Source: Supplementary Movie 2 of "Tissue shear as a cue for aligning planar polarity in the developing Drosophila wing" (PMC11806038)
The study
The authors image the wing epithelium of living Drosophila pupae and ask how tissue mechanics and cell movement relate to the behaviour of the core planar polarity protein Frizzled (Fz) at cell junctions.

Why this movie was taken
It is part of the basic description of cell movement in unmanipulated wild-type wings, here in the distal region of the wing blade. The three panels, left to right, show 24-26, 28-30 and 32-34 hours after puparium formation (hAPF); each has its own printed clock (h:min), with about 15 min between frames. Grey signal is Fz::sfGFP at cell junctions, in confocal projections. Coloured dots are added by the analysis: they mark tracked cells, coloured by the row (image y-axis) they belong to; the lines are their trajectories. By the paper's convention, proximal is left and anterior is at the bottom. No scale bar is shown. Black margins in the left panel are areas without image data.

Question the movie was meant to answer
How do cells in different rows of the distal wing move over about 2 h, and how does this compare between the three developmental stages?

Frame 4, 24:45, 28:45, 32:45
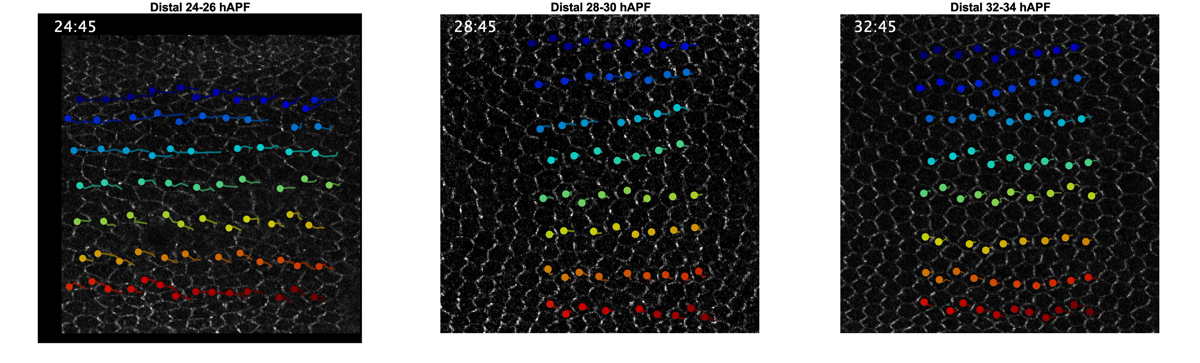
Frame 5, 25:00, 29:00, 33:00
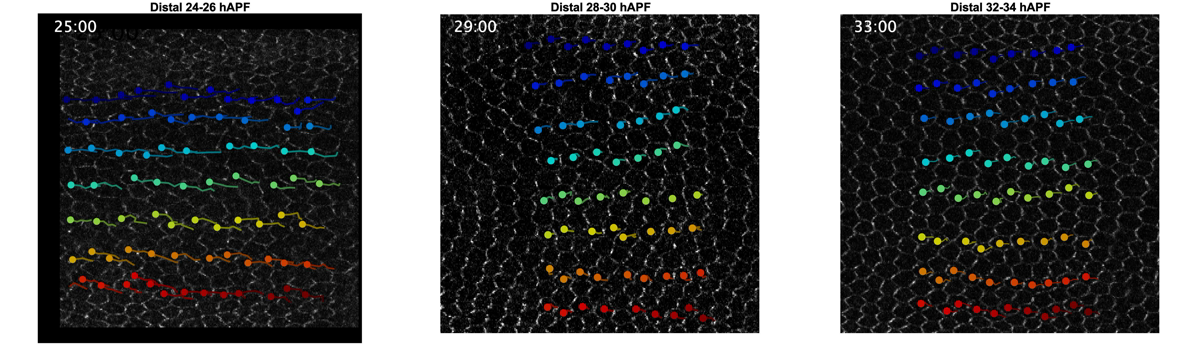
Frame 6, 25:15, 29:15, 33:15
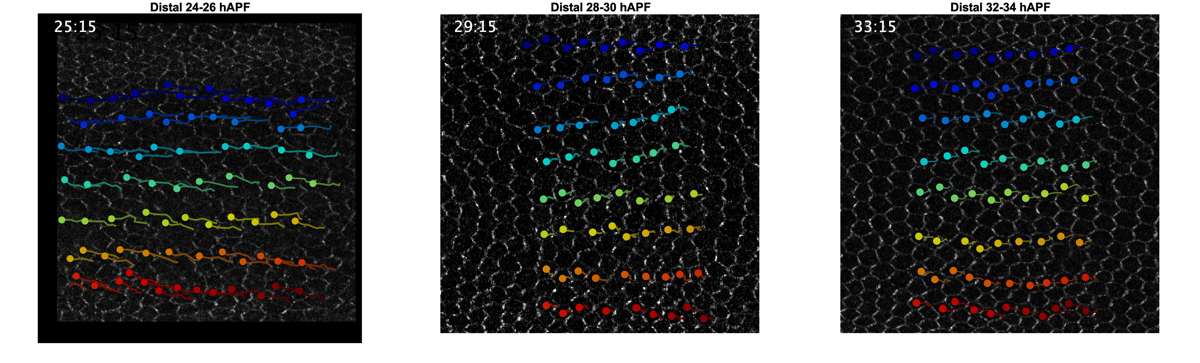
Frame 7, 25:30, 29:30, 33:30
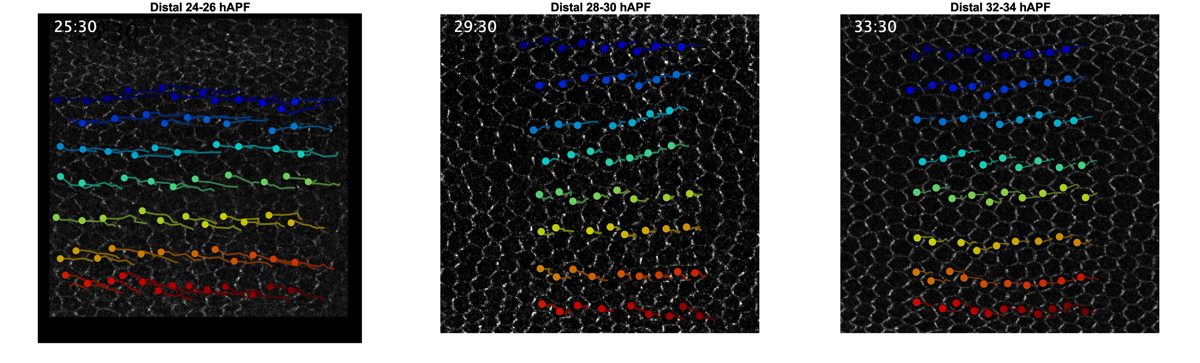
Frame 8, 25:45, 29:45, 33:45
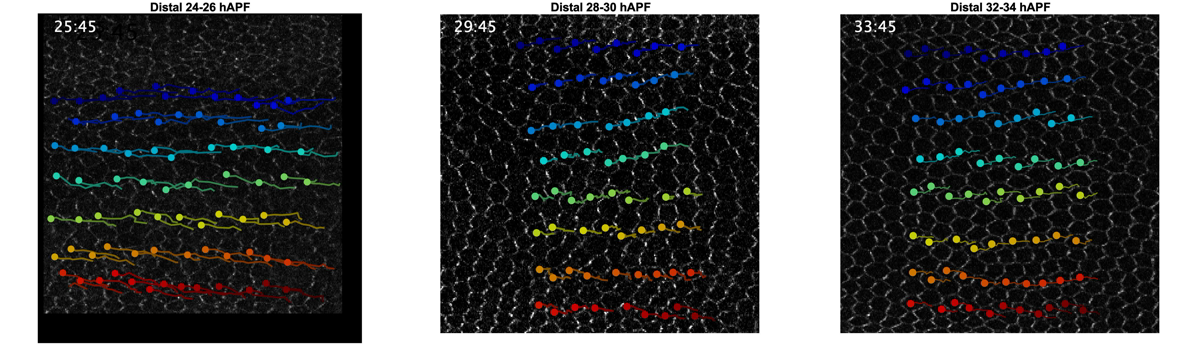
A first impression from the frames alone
Two neighbouring tracked cells in the mid-blade row separate steadily until their spacing nearly doubles. Seen: two successive tracked cells in the middle row keep a nearly constant spacing until 24:45. They then separate at every later time point. By eye on the close-ups, the spacing goes about 40, 40, 47, 42, 49, 56, 62, 70, 74 display pixels. The more proximal cell travels about half as far again as its distal neighbour. The next spacing distally shrinks from about 66 to 51, so the distal cell is also being approached from behind. The notes follow a fluctuating gap in the third row and miss this steadier one. Inference: a one-way opening confined to one spacing suggests that an untracked cell is wedging in (neighbour exchange), that one cell is elongating, or that a late division nearby is adding a cell. Uniform stretch of the row would not do this. Known: wing cells exchange neighbours during this flow, and the last divisions end at about this age.

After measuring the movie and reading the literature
Two wing cells separated by probable neighbour exchange
Two touching cells in one row of a developing fly wing drift apart after about 25 h as an untracked neighbour comes to lie between them, most likely a routine cell-neighbour swap of the kind the source paper already shows and counts.

The first reader saw two neighbouring tracked cells in the fourth row of the 24-26 h distal wing separate after 24:45 and suggested, among three options, that an untracked cell wedges between them. The separation is confirmed. The wedging is seen in part, and the completed exchange is inferred.

Two tests the claim needs could not be finished. Automatic segmentation to list each cell's neighbours failed in this small, overlaid movie. The new horizontal contact that would complete the exchange lies under the drawn trajectories and is not resolved.

The spacing runs 22.5, 25.1, 26.2, 22.6, 27.4, 30.6, 33.0, 38.9, 39.6 pixels, a 1.76-fold rise. It is the only one of 66 neighbouring pairs in this panel above 1.5 (median 1.02), and none of 57 and 66 pairs in the later panels reach that. The spacing immediately proximal stays at 22-23 pixels at start and end. The distal spacing shrinks overall, but unsteadily.

In the junction signal the two cells share one wall from 24:00 to 24:45. At 25:00 it is a bright vertex. At 25:15 and 25:30 a posterior neighbour, already an intact cell at 24:00, hangs between them, and by 25:45 to 26:00 it lies between the dots. I scored wall signal between the dots for all measurable pairs. At 26:00 this pair has none, the lowest of 51. Against this, the score is ordinary at 25:30 and 25:45, and the overall early-to-late change ranks only 11 of 60. An entering cell would bring its own walls, so this is compatible, but the score by itself supports insertion only in the last frame.

The best reading is a T1 neighbour exchange along the proximal-distal axis, one event in one wing. Division is unlikely because the inserted cell already exists; uniform stretch does not fit; a tracking error is unlikely but not excluded. What drives the exchange is untested.

It is ordinary. The source paper shows this geometry in the wild-type distal wing in the same hours (Fig. 3b), follows 41 distal horizontal junctions, and plots T1 frequency for the region (Suppl. Fig. 6g'). It says cells rearrange without confounding division then, and its review file says such cells are averaged into the velocities. Earlier papers report proximal-distal exchanges in this tissue. In the proximal movie large gains are commoner (8 of 46 pairs at 24-26 h), but I verified no exchange there. Only the identity of the two cells is new, so interest is low.

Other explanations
(1) Track switching or jitter, 0.05. For: independent template matching was too weak to check each step (c 0.3-0.6). Against: colour identity is kept, steps are smooth and both dots sit inside closed-looking cells. 
(2) Cell elongation with a residual contact kept under the overlay, 0.04. For: the overlay hides up to 56% of the strip. Against: the shared wall collapses to a vertex and another cell's walls appear between the dots. 
(3) Late division adding a cell, 0.01. Against: the inserted cell exists in frame 1, no rounding seen at 15-min sampling; the paper says the window is free of confounding divisions. 
(4) Uniform stretch: against, panel median 1.02 and adjacent spacing flat. 
(5) Image drift: moves both dots equally, so cannot change spacing.

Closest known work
PMC11806038 (source, opened) is nearest: same region, stage and geometry (Fig. 3b) and counted (Suppl. Fig. 6g'). What is left as new: only which two cells. 
PMC4574473 (opened): whole-blade tracking; T1 transitions at intermediate and late stages give PD shear. Population level. 
PMC11496784 (opened): AP junctions shrink and PD junctions elongate; rearrangements scored at 24-27 h APF. Its subject is an actin regulator. 
PMC7617321 (opened): distal pupal wing T1 orientation at 16-18 and 20-22 hAPF, more PD-oriented under tension. Earlier stage.

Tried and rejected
Local template matching (c 0.3-0.6, wandering peaks). Watershed segmentation (oversegmented, failed under overlays). p120ctn spacing counts (tracks lost). Proximal pairs with large gains (overlay hides whether a cell inserts). Identity with the Fig. 3b event (unlikely from time and tilt). Early-to-late change in wall score as a discriminator: not distinctive, rank 11 of 60. One run printed nothing and was repeated.

